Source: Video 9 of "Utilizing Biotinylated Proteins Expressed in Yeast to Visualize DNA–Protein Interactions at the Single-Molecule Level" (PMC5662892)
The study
The authors purify biotinylated budding yeast proteins, label them with streptavidin-coated quantum dots (Qdot705), and image them with single DNA molecules in a flow cell by TIRF microscopy. There are no cells in view.

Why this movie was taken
It belongs to the set on the origin recognition complex (ORC) and lambda DNA with inserted yeast replication origins, most likely the substrate carrying both ARS1 and ARS609 (about 50 kb). Each DNA is tethered by one biotinylated end to the coverslip and exposed to 100 µl/min buffer flow (left to right in the paper's schematic). This single greyscale panel appears to be the DNA channel: SYTOX Orange, excited at 532 nm. ORC-Qdot705 (405 nm excitation) was recorded at the same time in a separate channel. Exposure was 100 ms with a 100 ms interval; no clock is printed. Scale bar 10 µm.

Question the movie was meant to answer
Where do the tethered DNA molecules lie, how are they extended under flow, and how do they behave over time, as a reference for locating ORC?

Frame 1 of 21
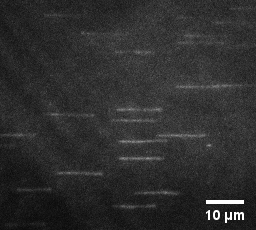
Single lambda DNA molecules, probably carrying the yeast origins ARS1 and ARS609, are each held to the coverslip by one biotinylated end, while buffer drag pulls the rest downstream against the polymer's entropic tendency to coil. Tension is greatest at the tether and falls to zero at the free end, so the free end should fluctuate most. SYTOX Orange bound along the duplex reports DNA, not protein. In yeast, ORC binds origins and helps load the MCM helicase; here the DNA outlines supply the map on which ORC-Qdot705, recorded separately, can be placed. This movie alone cannot show whether ORC is bound.

The molecules are already stretched parallel to the flow. Many span about 12–13 µm, roughly three-quarters of the 17 µm expected for 50 kb of bare B-form DNA, so drag extends them well but not fully. Shorter ones, near 9 µm, may be broken or partly stuck to the surface. One continuous outline of about 20 µm exceeds a single bare contour, so it is probably two overlapping or joined molecules, although bound dye can also lengthen DNA. A compact spot may be a short or collapsed fragment or a dye aggregate. Uneven staining probably reflects segments moving in and out of the evanescent field, or uneven dye binding and illumination.

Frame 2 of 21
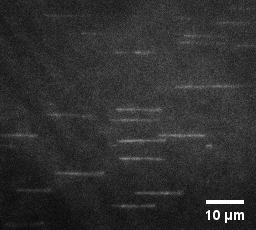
The DNA molecules remain in a steady balance between drag and entropic recoil, so this interval shows thermal fluctuation rather than net stretching or collapse. Nearly all keep their place and alignment, and their upstream ends stay within about half a micrometre, as expected if those are the tethers. One well-stained molecule low in the field reaches about 1 µm farther downstream, while most others change by less. DNA under this tension probably relaxes within a few tenths of a second, so each frame should sample a largely, though perhaps not wholly, fresh conformation.

One dim molecule loses sight of much of its downstream part while its upstream part persists. That low-tension segment has probably swung away from the surface and out of the evanescent field; breakage would look similar here, so only its return would settle it. The compact spot is now slightly drawn out, which weakly favours a short mobile DNA over a rigid dye aggregate.

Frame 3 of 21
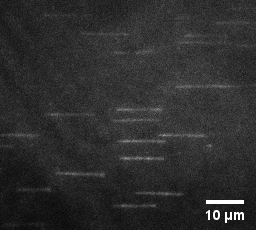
The dim DNA whose downstream part vanished earlier is intact: its outline again runs about 12 µm from the same upstream end. This rules out breakage and supports the idea that the low-tension segment left the evanescent field and then sank back toward the glass. A gap in SYTOX Orange signal therefore need not mean a gap in the DNA, which matters when placing ORC on these outlines.

Another molecule still appears as two pieces, and its downstream piece now tilts slightly across the flow. It may be one DNA whose middle bows away from the surface, or two short DNAs tethered in line; their persistent separation leaves both possible.

Elsewhere, upstream ends hold and lengths change little, so drag and recoil remain balanced. A well-stained molecule low in the field angles slightly sideways toward its downstream end, the greater freedom expected where tension is lowest.

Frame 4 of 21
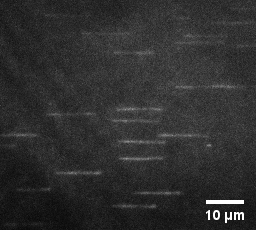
The DNA that looked like two pieces may be one tethered molecule. A faint SYTOX Orange signal now bridges the gap, making a nearly continuous outline of about 10.5 µm, and the tilted downstream part has swung back in line with the flow. A middle segment that had bowed away from the glass and come back would look like this, but so would two short DNAs in line whose ends now meet, and the bridge is too weak to choose.

The roughly 20 µm outline changes the opposite way: its middle dims over about 4 µm while stretches on either side stay visible. This could be one segment lifting or the junction between two molecules, so its composition remains open.

The well-stained molecule low in the field straightens, and its free end retracts by nearly 1 µm while its upstream end barely moves. This is the fluctuation expected where tension is lowest. Elsewhere extension is essentially unchanged, so drag and recoil remain balanced.

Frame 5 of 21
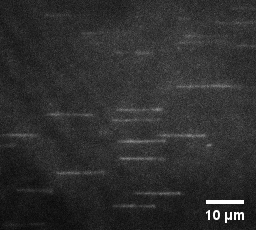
The DNA molecules keep fluctuating around the same drag-recoil balance, with no net stretching. The well-stained molecule low in the field regains almost the 1 µm it had just lost, while a central molecule shortens by roughly as much and its downstream end becomes brighter, as if slack DNA had gathered there or settled nearer the glass. Free ends therefore move in opposite directions, which argues against a uniform change in flow.

Two dim molecules in the upper field each lose about a third of their downstream signal, including the one that faded and returned earlier; their upstream parts persist. Low-tension segments have probably lifted out of the evanescent field again. Others in the upper field keep their signal, so a shared change in focus or illumination is unlikely, although the fading is close to the noise.

The gap in the 10.5 µm molecule reopens, so its bridge was transient and one DNA versus two remains unsettled. The middle of the roughly 20 µm outline refills, favouring a segment that lifted and returned, although overlapping molecules remain possible.

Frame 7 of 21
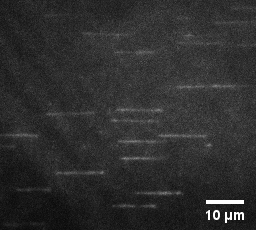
The DNA molecules still hold their extension, while individual segments keep moving toward and away from the glass. The upper-field molecules part ways: one regains a 12 µm outline and another dims and refills downstream, yet their neighbour keeps only a short upstream stretch. Such different timing so close together favours independent fluctuation over a shared change in focus or flow. Two central molecules also dim over their last 2 µm or so, where tension is lowest.

A previously continuous molecule near the bottom opens a gap of about 1 µm, yet both ends stay put. Flow should sweep away a piece severed from a singly tethered DNA, so this may be an intact molecule with a raised or poorly lit segment; a second hold on the glass beside the gap would also keep the downstream part in place. The 10.5 µm molecule is faintly bridged again, which fits one DNA or two in line. The roughly 20 µm outline dims again near its middle, which still fits either one lifting segment or a junction.

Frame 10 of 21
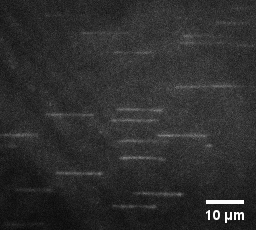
The DNA molecules remain tethered and extended, and the gap near the bottom partly refills while both ends stay put and the length holds near 11.5 µm. A break is therefore unlikely to have just occurred, but the molecule does not behave as one freely waving chain. So far its sideways wandering is about 0.09 µm midway along the upstream part, only 0.04-0.05 µm beside the gap, and 0.12 µm near the downstream end. Low-tension DNA should wander more and more toward its free end, so something probably holds this molecule to the glass near the gap, or a second tethered DNA begins there.

The upper-field molecule that kept only a short upstream stretch regains several micrometres of faint downstream signal. Its DNA was therefore probably still attached, with its low-tension part wandering through the edge of the evanescent field. The two central molecules that had dimmed downstream first recover together, then diverge: one stays visible to its end, which dips sideways, while its neighbour's tail turns faint again. That divergence again suggests separate thermal motion within steady flow.

The roughly 20 µm outline is again continuous though weak in its middle, and one molecule versus two overlapping ones remains unsettled.

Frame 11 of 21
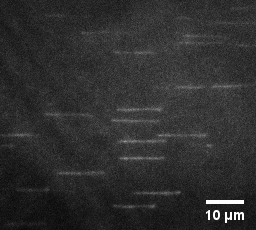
The DNA molecules stay near the same drag-recoil balance while their low-tension segments keep moving independently. The central molecule whose tail had faded is visible along its full length of nearly 13 µm again, so that part probably settled back into the evanescent field. Its neighbour's dipped end swings back in line with flow. In the upper field, the molecule long reduced to a short upstream stretch recovers a faint outline of about 10 µm, strengthening the case that its DNA was still attached. The molecule running beside it hardly changes over the same interval, which again argues against a shared focus or flow change.

The roughly 20 µm outline reopens near its middle, now with a clear gap of about 2 µm. Repeated opening in this region, together with a length beyond one bare contour, mildly favours two molecules in line, with the upstream one's free end lifting or retracting. A single DNA with a raised segment remains possible.

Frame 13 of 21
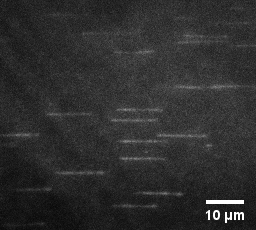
The DNA molecules hold their drag-recoil balance, with no net extension or loss. One well-stained molecule in the lower field pulls its free end in by nearly 1 µm, then regains its length of about 13 µm while the tethered end moves much less. This brief recoil and re-extension fits thermal motion of low-tension DNA.

In the upper field, the molecule that was long reduced to a short stretch now shows an outline of nearly 12 µm, so its DNA was attached and has returned to the evanescent field. In the 10.5 µm molecule, the downstream part tilts across the flow again while the middle stays dim. Its sideways wandering so far rises to about 0.16 µm in the dim middle, drops to 0.08 µm where the well-stained downstream part begins, then rises again to the end. A single free tail should loosen steadily downstream, so a second hold on the glass or a second DNA tethered in line is now likelier than one freely bowed chain.

The gap in the roughly 20 µm outline narrows and gains faint signal, but the same region stays weak. This recurring position fits a junction between two molecules, though uneven dye binding or a raised segment could produce it too.

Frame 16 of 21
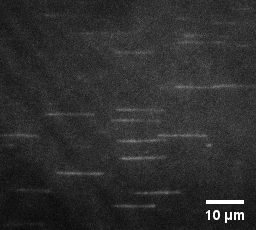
The DNA molecules stay anchored and extended, and their slack segments keep bending in and out of the evanescent field. The left-central molecule briefly loses signal in its middle while its downstream part tilts, then refills and reaches nearly 13 µm, so the gap was not a break. The 10.5 µm molecule straightens and is bridged again, which one DNA with a second hold on the glass or two DNAs end to end would both allow. In the upper field, one of two closely spaced molecules loses most of its downstream signal while its neighbour stays visible, which again suggests independent motion.

The roughly 20 µm outline largely closes its gap and curves gently through the former junction, spanning about 21 µm to the edge of view. Its motion so far is not that of one chain. Sideways wandering grows from 0.04 µm at the upstream end to 0.14 µm before the junction, falls to 0.07 µm just past it, then grows again toward the far end. A second tether just past the junction would do this, so two molecules in line, about 10 µm apart at their tethers, are now much the likelier reading.

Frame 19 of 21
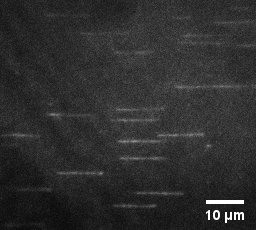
The DNA molecules remain in drag-recoil balance, with free ends still moving in opposite directions. One central molecule draws its downstream end in by about 0.7 µm over several frames, while a molecule low in the field extends its free end by up to 1 µm and keeps most of that gain. A common change in flow would move both the same way, so thermal motion remains the likelier cause.

The left-central DNA brightens over roughly 3 µm near its tether and dims downstream, yet still spans about 12.5 µm. Gathered slack is unlikely where tension is highest; that segment probably moved closer to the glass, although a passing DNA fragment could add signal. In the upper field, the faded member of the close pair refills faintly while its neighbour holds roughly steady.

The long outline dims and partly refills at its junction again. The stretch just upstream of the junction is probably the loose end of the first molecule, which comes and goes, while the well-stained stretch just past it, near the second molecule's tether, stays visible.

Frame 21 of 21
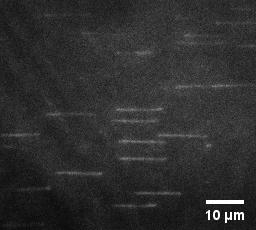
The DNA molecules end the movie as they began, tethered and extended, with thermal motion reshaping their slack downstream parts. The molecule just above the compact spot lengthens by about 1 µm to about 13 µm, and its tail swings from one side of the flow axis to the other while its tether barely moves. A lower molecule instead draws its free end in by nearly 1 µm, so flow has not changed for all. The uppermost central DNA, whose tail had faded, regains it, brightest at the tip, where slack may have gathered or settled near the glass. The dim upper-field molecule that faded early on loses its downstream signal once more.

The 10.5 µm outline dims upstream and brightens downstream, as two separately held parts could. The long outline reopens a gap of about 3 µm while both sides stay in place, as expected if one molecule's loose end lifts beside the next one's tether.

For placing ORC, tethers are therefore the steadier reference, while free ends and gaps are less reliable landmarks, and some outlines probably need to be split in two before any position is measured along them.

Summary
Each DNA molecule is held to the glass by one biotinylated end, while buffer drag stretches it against entropic recoil. Tension should therefore fall from tether to free end. SYTOX Orange reports duplex DNA lying within the evanescent field. The 21 frames cover about 4 s if each 100 ms exposure was followed by a 100 ms pause, or about 2 s if frames began 100 ms apart.

The molecules were already extended in frame 1, many to 12–13 µm, and stayed so through frame 21. Upstream ends mostly held within about 0.5 µm, while free ends moved by up to 1 µm, often in opposite directions, which fits thermal motion better than changing flow. Sideways motion shows the tension gradient best: in most molecules it rises steadily from 0.03–0.05 µm at the upstream end to 0.15–0.25 µm at the downstream end. Downstream parts of dim molecules vanished and returned (frames 2–3, 5–13), probably by leaving and re-entering the evanescent field. No molecule clearly broke or detached.

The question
The movie answers the question largely. Frame 1 locates most molecules and shows them parallel to flow. Many reach about three-quarters of the 17 µm bare contour length. Each intercalated dye lengthens DNA by about 0.34 nm (PMC4557362), so their true fractional extension is probably lower. Frames 4, 10, 13 and 21 show a steady mean extension with mobile free ends.

The quiet upstream ends and the steady rise in sideways motion support the assigned tether side, although no flow stop or reversal confirms it. Gaps and fading tails make some outlines incomplete (frames 2, 5, 7), so tethers are the best reference. The companion ORC-Qdot recording of the same field matches frame for frame: on most molecules tested the dots move sideways with the DNA beneath them, so that ORC rides on DNA. Sequence orientation and the ARS positions still cannot be read here. In other work, yeast ORC also binds and diffuses on non-origin DNA and halts at origins (PMC7998030), so a dot alone does not mark an ARS.

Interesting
1. The roughly 21 µm outline is very probably two molecules in line (high confidence). Its middle weakens (frames 4, 11, 13, 21) and refills (frames 5, 15, 20); sideways motion falls from 0.14 to 0.07 µm past that point and then grows again, and the two halves move independently. In the companion recording, an ORC dot just past the junction moves like one on a free end, over DNA that is nearly still. Stopping flow should show recoil toward two tethers.

2. The 10.5 µm outline and the 11.5 µm molecule near the bottom, which gapped in frame 7, are also quiet near their middles, and their two halves do not move together as those of ordinary molecules tend to. Each may be one DNA with a second contact on the glass, perhaps through bound ORC-Qdot, or two short DNAs in line (moderate confidence that they are not freely waving single chains). Flow reversal, or cutting at a known site, would separate these.

3. The compact spot keeps its place and is elongated along the flow throughout, about 1.2 by 0.7 µm, with no ORC signal on it. It may be a short or collapsed tethered DNA rather than a dye aggregate (low confidence). Raising the flow should stretch a collapsed molecule, and DNase should remove accessible DNA of either kind but not a dye aggregate.

